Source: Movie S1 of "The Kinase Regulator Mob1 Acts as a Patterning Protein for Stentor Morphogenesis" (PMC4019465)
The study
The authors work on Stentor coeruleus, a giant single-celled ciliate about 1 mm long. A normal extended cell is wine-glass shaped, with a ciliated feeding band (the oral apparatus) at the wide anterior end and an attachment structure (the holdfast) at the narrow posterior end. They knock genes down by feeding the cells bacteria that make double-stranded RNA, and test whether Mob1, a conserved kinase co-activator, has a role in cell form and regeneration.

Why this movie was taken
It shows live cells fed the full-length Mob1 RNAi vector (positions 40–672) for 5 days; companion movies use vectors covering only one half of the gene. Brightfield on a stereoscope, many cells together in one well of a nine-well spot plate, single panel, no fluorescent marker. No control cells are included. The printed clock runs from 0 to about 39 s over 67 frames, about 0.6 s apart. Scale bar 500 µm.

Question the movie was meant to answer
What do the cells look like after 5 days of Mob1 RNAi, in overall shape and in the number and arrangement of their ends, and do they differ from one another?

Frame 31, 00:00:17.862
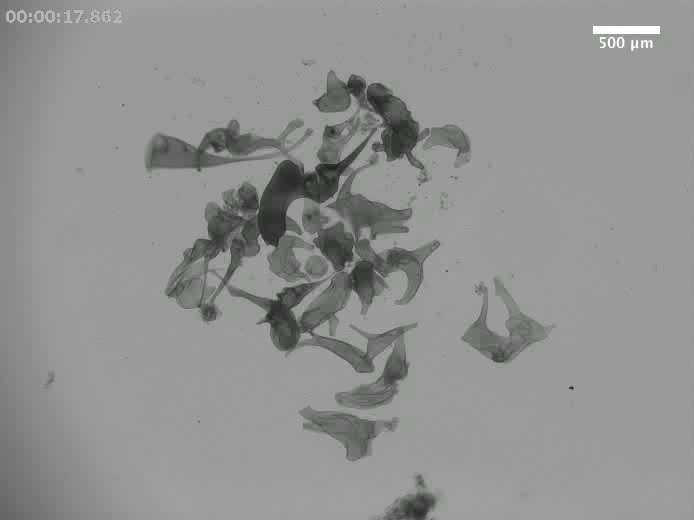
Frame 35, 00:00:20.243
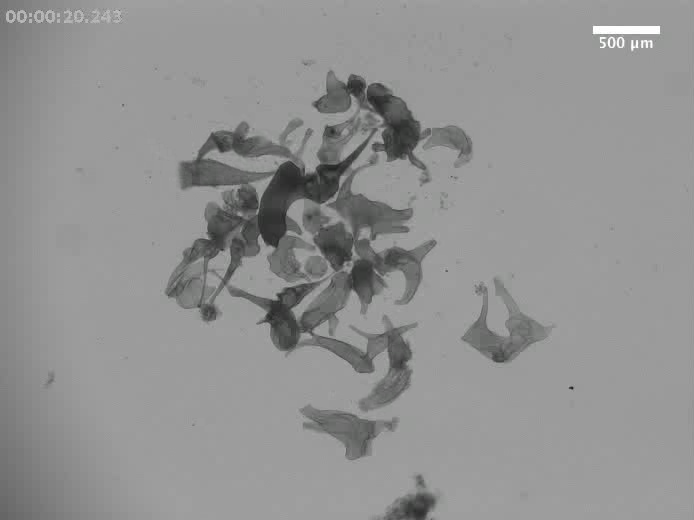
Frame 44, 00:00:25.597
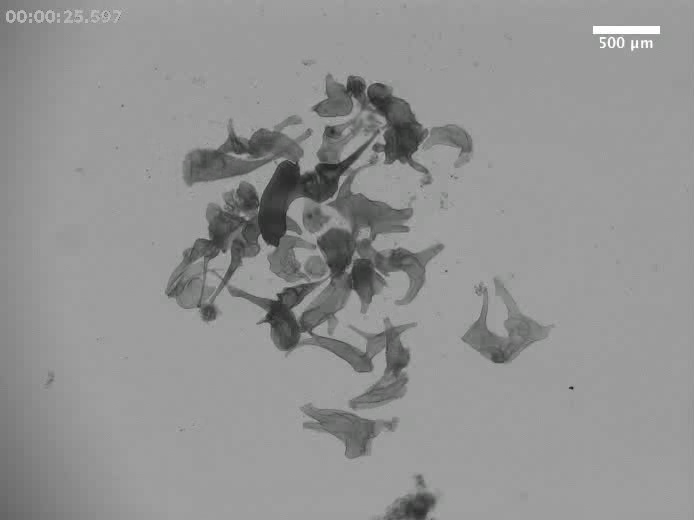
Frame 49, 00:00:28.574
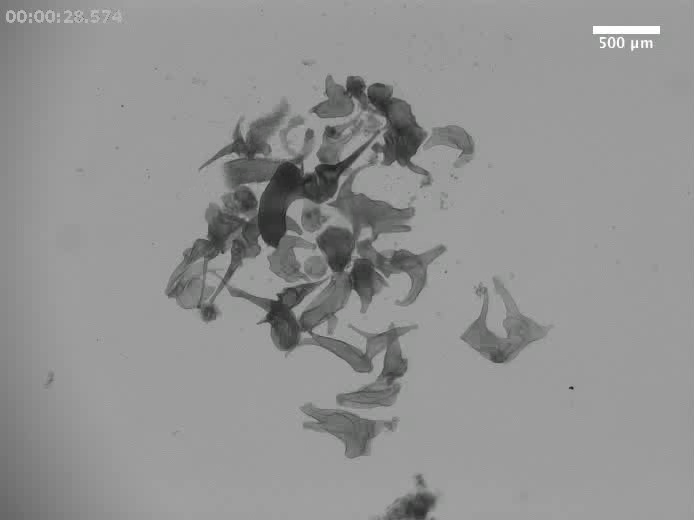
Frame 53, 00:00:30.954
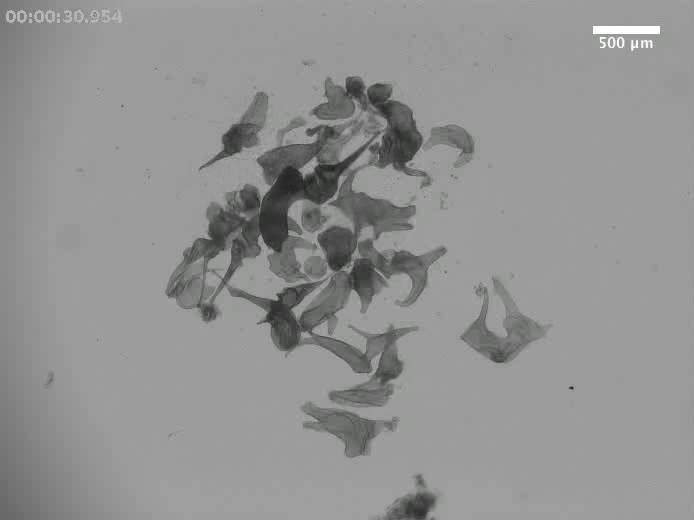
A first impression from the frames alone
Slow, graded shortening with a thickening stalk, several seconds before an abrupt contraction in the same cell. Seen: traced length falls from about 1.2 to about 0.7 mm between roughly 18 and 31 s while the stalk near the held tip thickens and folds. Length then stays near 0.7 mm until the cell collapses to about half that within about 1.2 s (frames 57-59). Established: Stentor contraction is usually described as a fast, calcium-triggered myoneme twitch. Inference: the cell may have a second, graded shortening mode (partial myoneme tone, slow sliding in the cortex, or cilia pushing the body back against a held tail). If real, fast and slow shortening occur in sequence in one cell. Tilt and hidden parts of the tail could inflate the apparent shortening.

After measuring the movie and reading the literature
One Stentor shortens gradually before it snaps shut
One of three traced trumpet-shaped Stentor cells drew in its stalk to about 60% of its starting length over roughly 12 seconds, stayed short for a few seconds, and only then made the usual abrupt contraction; the cause was not tested.

What speaks against a general claim comes first. Only 1 of 3 traced attached wine-glass cells shortened gradually. In Movie S3 one cell showed no decline before snapping in one frame from 1.37 to 0.58 mm, and another kept 1.83-1.94 mm throughout. S2 could not be measured. There are no control cells, and no calcium, cilia or depth data, so mechanism is untested.

In the one cell, the observation stands. It keeps a length of 1.24-1.30 mm for 18 s, shortens to about 0.70 mm by 31 s, recovers slightly to 0.76 mm, and collapses to 0.39 mm between frames 57 and 59. Tracing error is about 0.03 mm; the stage and held tip stay still. Shortening comes in two bouts, about 18-21 s and 26-30 s.

The stalk is partly hidden in frames 34-48, and near the tip it does not thicken until about frame 40, so the first bout may contain slack or tilt. The later state is firmer: when the cell is clear again in frames 56-57 the stalk is about 84 µm wide instead of about 34. A second method without tracing gives 6.1-6.8 px before and 11.2-11.5 px after, while a neighbour's stalk alongside stays at 8.1-10.0 px. At the shortest moment, frames 52-54, that method reads only 8.0-9.0 px, so length and width do not track each other perfectly. Tilt or focus alone still cannot explain the final thickening.

Cause is inference. In frames 49-54 the cell backs past its own anchor and the stalk hooks over, suggesting a push, not a pull on the holdfast. A neighbour's tail touches it until about frame 47. Yet when the cell moves forward again it stays short and thick. I favour the ordinary step from trumpet towards cone shape, helped by backing or contact. Small repeated twitches below 0.6 s cannot be excluded.

The source paper does not report this: the text and figures showing Mob1 RNAi cells give stills, counts and hour-scale series. The nearest paper, PMC9663998, describes three shapes with slow elongation and millisecond contraction; what remains new is a timed slow shortening followed by a snap in one attached cell. PMC8017755 reports a slower, wound-linked shortening.

I score this as one documented example of a probably ordinary behaviour. It also shows why shape comparisons need fully extended cells, as the authors specified.

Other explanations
1) All tilt or hidden loop: about 7%. For: occlusion in 34-48 and unchanged tip width in 32-38. Against: near-doubled stalk width by two methods with a stable neighbour control, and the whole cell visible at 56-57. Part of the first bout may still be this.
2) Passive compression by backward swimming or by contact with the tailed neighbour: about 15%. For: hooked stalk at 50-54; neighbour's tail lies on the cell until about frame 47 and then moves off as bout two proceeds; both S3 cells without such handling kept their length. Against: the cell stays short and thick after moving forward.
3) Many small fast twitches below 0.6 s sampling: about 8%. For: cannot be resolved. Against: mouth moves continuously over six frames, no rounding.
4) A distinct slow motor, or a Mob1-specific defect: about 5%. Untested; the two S3 Mob1 RNAi cells did not do it.
5) Swapped identity: very unlikely; both stalks are followed separately.

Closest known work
Nearest: PMC9663998 (opened). Same: S. coeruleus takes trumpet, cone and droplet shapes; elongations last 16-108 s, trumpet-to-droplet contraction takes milliseconds. Different: the passages I read do not time a slow trumpet-to-cone shortening, nor slow shortening followed by a snap in one attached cell. That timed sequence, in one cell, is all that is left as new.
PMC8017755 (opened). Same: slow 'contraction', often with decreased length and increased width, reported as not due to myonemes or cilia. Different: wound-linked folding over about 100-250 s; no wound was seen here.
PMC4019465 (source, opened): no dynamics.
Tartar 1961 was not accessible; slow retraction may well be described there (unchecked).

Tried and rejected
Rejected: stage drift, tip slippage and cell swapping, focus or threshold change (neighbour stalk stable), tilt as the whole cause, and a smooth single ramp (it is two bouts).
Not used: half-maximum widths in frames 47-54 and 59-67 (folds, crossings, rounded body). Automatic tracking of two S3 cells failed ('right' gave 0.22-0.40 mm, 'hook' jumped 0.44-0.64 mm) and is discarded. The S3 vertical cell's geodesic length runs about 0.2 mm above its calliper length but both show no decline before the snap, and both find the snap, so the tracker detects contraction. That cell's calliper length fell once from 1.40 to 1.30 mm between frames 38 and 44 as it swung; this 7% is the scale of change I treat as not shortening.
A volume check was only a rough hand sum with interpolated crossings (about 15% agreement) and is not relied on. Ten searches found no direct timing of slow shortening in attached unwounded Stentor.

